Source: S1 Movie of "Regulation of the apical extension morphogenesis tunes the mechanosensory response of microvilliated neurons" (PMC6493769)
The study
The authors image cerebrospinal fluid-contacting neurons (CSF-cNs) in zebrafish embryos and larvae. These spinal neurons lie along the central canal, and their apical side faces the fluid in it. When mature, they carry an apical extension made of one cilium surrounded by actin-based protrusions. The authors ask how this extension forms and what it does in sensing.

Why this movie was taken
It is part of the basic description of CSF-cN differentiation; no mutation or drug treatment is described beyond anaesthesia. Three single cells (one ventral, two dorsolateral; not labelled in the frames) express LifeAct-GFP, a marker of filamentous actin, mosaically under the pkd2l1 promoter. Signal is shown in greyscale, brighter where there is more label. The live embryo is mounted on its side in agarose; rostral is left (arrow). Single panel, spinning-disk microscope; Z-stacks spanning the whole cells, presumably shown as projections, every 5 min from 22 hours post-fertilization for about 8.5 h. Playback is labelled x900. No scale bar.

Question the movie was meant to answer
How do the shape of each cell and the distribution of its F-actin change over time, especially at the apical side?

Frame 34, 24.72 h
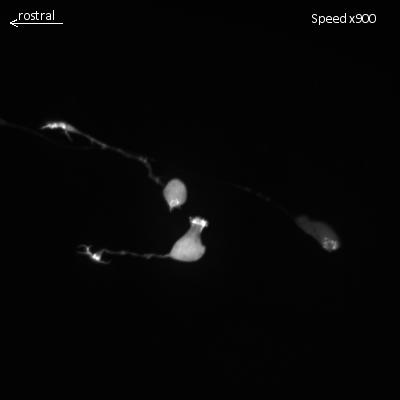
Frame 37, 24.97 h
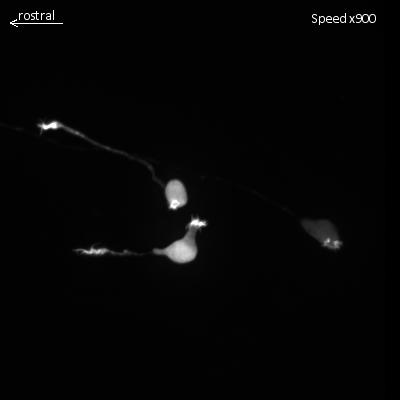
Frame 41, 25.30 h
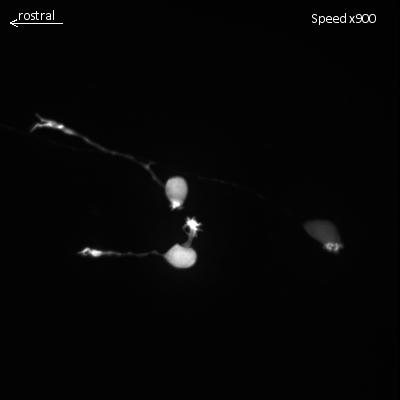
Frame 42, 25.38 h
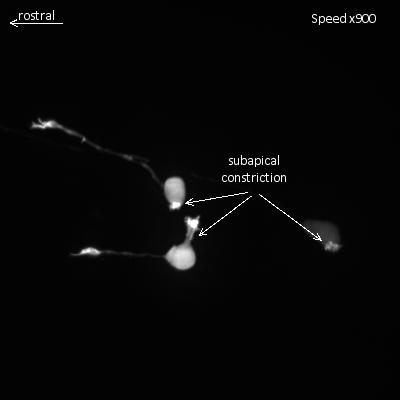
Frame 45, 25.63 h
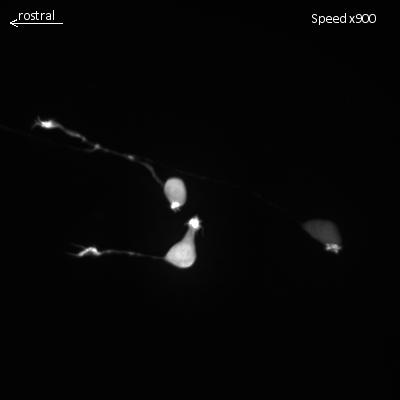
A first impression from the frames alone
Subapical constriction is reversible and recurs. Seen: the ventral cell forms a thin stalk by 25.30 h, refills it to a teardrop by 25.96 h, then narrows again around 26.87, 27.78 and 28.44 h, while its apex shifts little compared with the soma. This fits poorly with constriction as a one-way step between microvilli initiation and elongation. Inference: cytoplasm or the nucleus may move toward and away from a junction-anchored apex under pulsatile cortical tension, as in other epithelia with pulsed actomyosin. Passive squeezing by unlabelled neighbours is the main alternative. Rotation in projection could account for part of the change in width, but less easily for the soma rounding and refilling.

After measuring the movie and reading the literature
Sensory neuron's thin neck forms, then refills
In one young fluid-contacting spinal neuron (1 of 3 cells filmed), the neck thinned to a stalk for about 30-40 minutes while its tip stayed at the canal, then refilled to a bottle shape that lasted to the end of the movie; why this happened was not tested.

What cannot be tested comes first. Nothing but F-actin in three scattered cells is labelled, so neither the cause nor how common this is can be settled. The one other movie shows calcium signals and cannot test it.

What is seen, in 1 of 3 cells: the ventral neuron's neck narrows slowly from 17.6 to 12 px over three hours. It then thins to a stalk of about 7 px for seven distinct time points, about 30-40 min, and refills to 13.7 px. Label leaves the neck and returns, at three thresholds, while the soma of the nearer dorsolateral cell barely moves. The soma shifts away from the canal; the apex keeps its depth but slides 7 px rostrally. The sharpest step, frame 36 to 37, lies on a probable break between imaging sessions, but deepening and refilling happen inside one session. The right dorsolateral cell shows no such event; the left one shows none by eye, though its automatic measurement failed.

The claimed recurrences are not confirmed, 0 of 3: widths at those times are within 0.75 SD of the late mean, and later dips are about 15-20% with no period. The fair summary is one deep, reversible episode on top of a lasting narrowing of about 30%.

The cause is inferred. A neighbour pushing on the neck remains my first choice at about 40%, since cytoplasm bulges into the axon base, the soma top flattens, and a dorsolateral cell is dented and recovers later. But measurement weakened the case: the early notch is only slightly deeper caudally, and the stalk is concave on both sides, more so rostrally. A single contraction by the cell itself (about 30%) fits the two-sided shape and the bright stalk fibres, but the apical actin band does not measurably compact. Soma or nuclear movement (about 20%) is open.

The source paper presents subapical constriction as a step in a one-way sequence; I found no mention of reversal in the passages read. Its Stage 3 panel, labelled 30 hpf, looks by eye like frame 37, about 25 h, at the start of the stalk. This is one panel, not a numerical match. It does not overturn the sequence: the neck ends narrower than it began, and 72-hpf ventral cells have clear necks.

Nearest known case: mouse rods, anchored apically, whose nuclei move to and fro, probably pushed basally by neighbours. What is new is one comparable event in a zebrafish CSF-cN. The test needed is a membrane, nuclear and myosin label across many CSF-cNs.

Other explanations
(1) One contraction of the cell's own cortex, then relaxation: about 30%. For: two-sided narrowing and bright fibres in the stalk. Against: the apical actin band does not measurably compact (13.7±1.2 px before, 12.2±0.9 during, 11.4±1.4 after; 11.9±2.0 late). Repeated pulsing, the first reader's version, is not supported.
(2) Active movement of the nucleus or soma with passive thinning of the neck: about 20%. For: soma moves basally and comes back. Untested: no nuclear label.
(3) Rotation, focus, session splice or display scaling as the main cause: about 5%. Against: label leaves the neck, soma rounds, the nearer dorsolateral soma is nearly still, deepening and refilling fall inside one session. These could explain the late 15-20% dips.
(4) Stress or an abandoned detachment: about 5%; the apex and microvilli persist to 30.5 h.

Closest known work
Nearest opened: PMC8356022 (passages): post-mitotic, apically anchored mouse rods repeatedly move apically, then drift basally, likely passively pushed by neighbours. Same: to-and-fro soma of an apically anchored neuron. Differs: mouse retina, many events, fast phase apical; here one event in one cell, with a fast basal phase. Left as new: one such narrow-and-refill event in a zebrafish CSF-cN.
PMC6493769 (source, opened passages): same cell type and constriction; no reversal found.
PMC2791877 (passages): zebrafish retinal progenitors; actomyosin drives nuclear migration, neighbour nudges suggested. Differs: progenitors.
PMC4309187 (passages): review, crowding and passive basal nuclear movement. Differs: mostly mammalian progenitors.
PMC3369957 (passages): lateral floor plate divisions produce KA'' cells; no neuron-shape dynamics seen in the passages.
PMC10570144 (abstract only): apical constriction synchronised with mitosis in progenitors.
PMC5653239 (abstract only): apical abscission in delaminating neurons; here the apex is kept.

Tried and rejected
Periodic pulsing: 0 of 3 claimed recurrences confirmed. My own earlier 'one-sided notch' argument: weakened by measurement. My own 'apical actin compacts' argument: not supported, band width unchanged within scatter. My own 'no bulb at the axon base late': corrected, smaller swellings occur at 93-99. Left dorsolateral neck measurement: failed, not used. Neighbour outline at high gain: nothing but compression blocks, uninformative. Session splice or field shift as whole cause: rejected. First width script failed, rerun. Row widths without tilt correction replaced by axis-normal profiles.

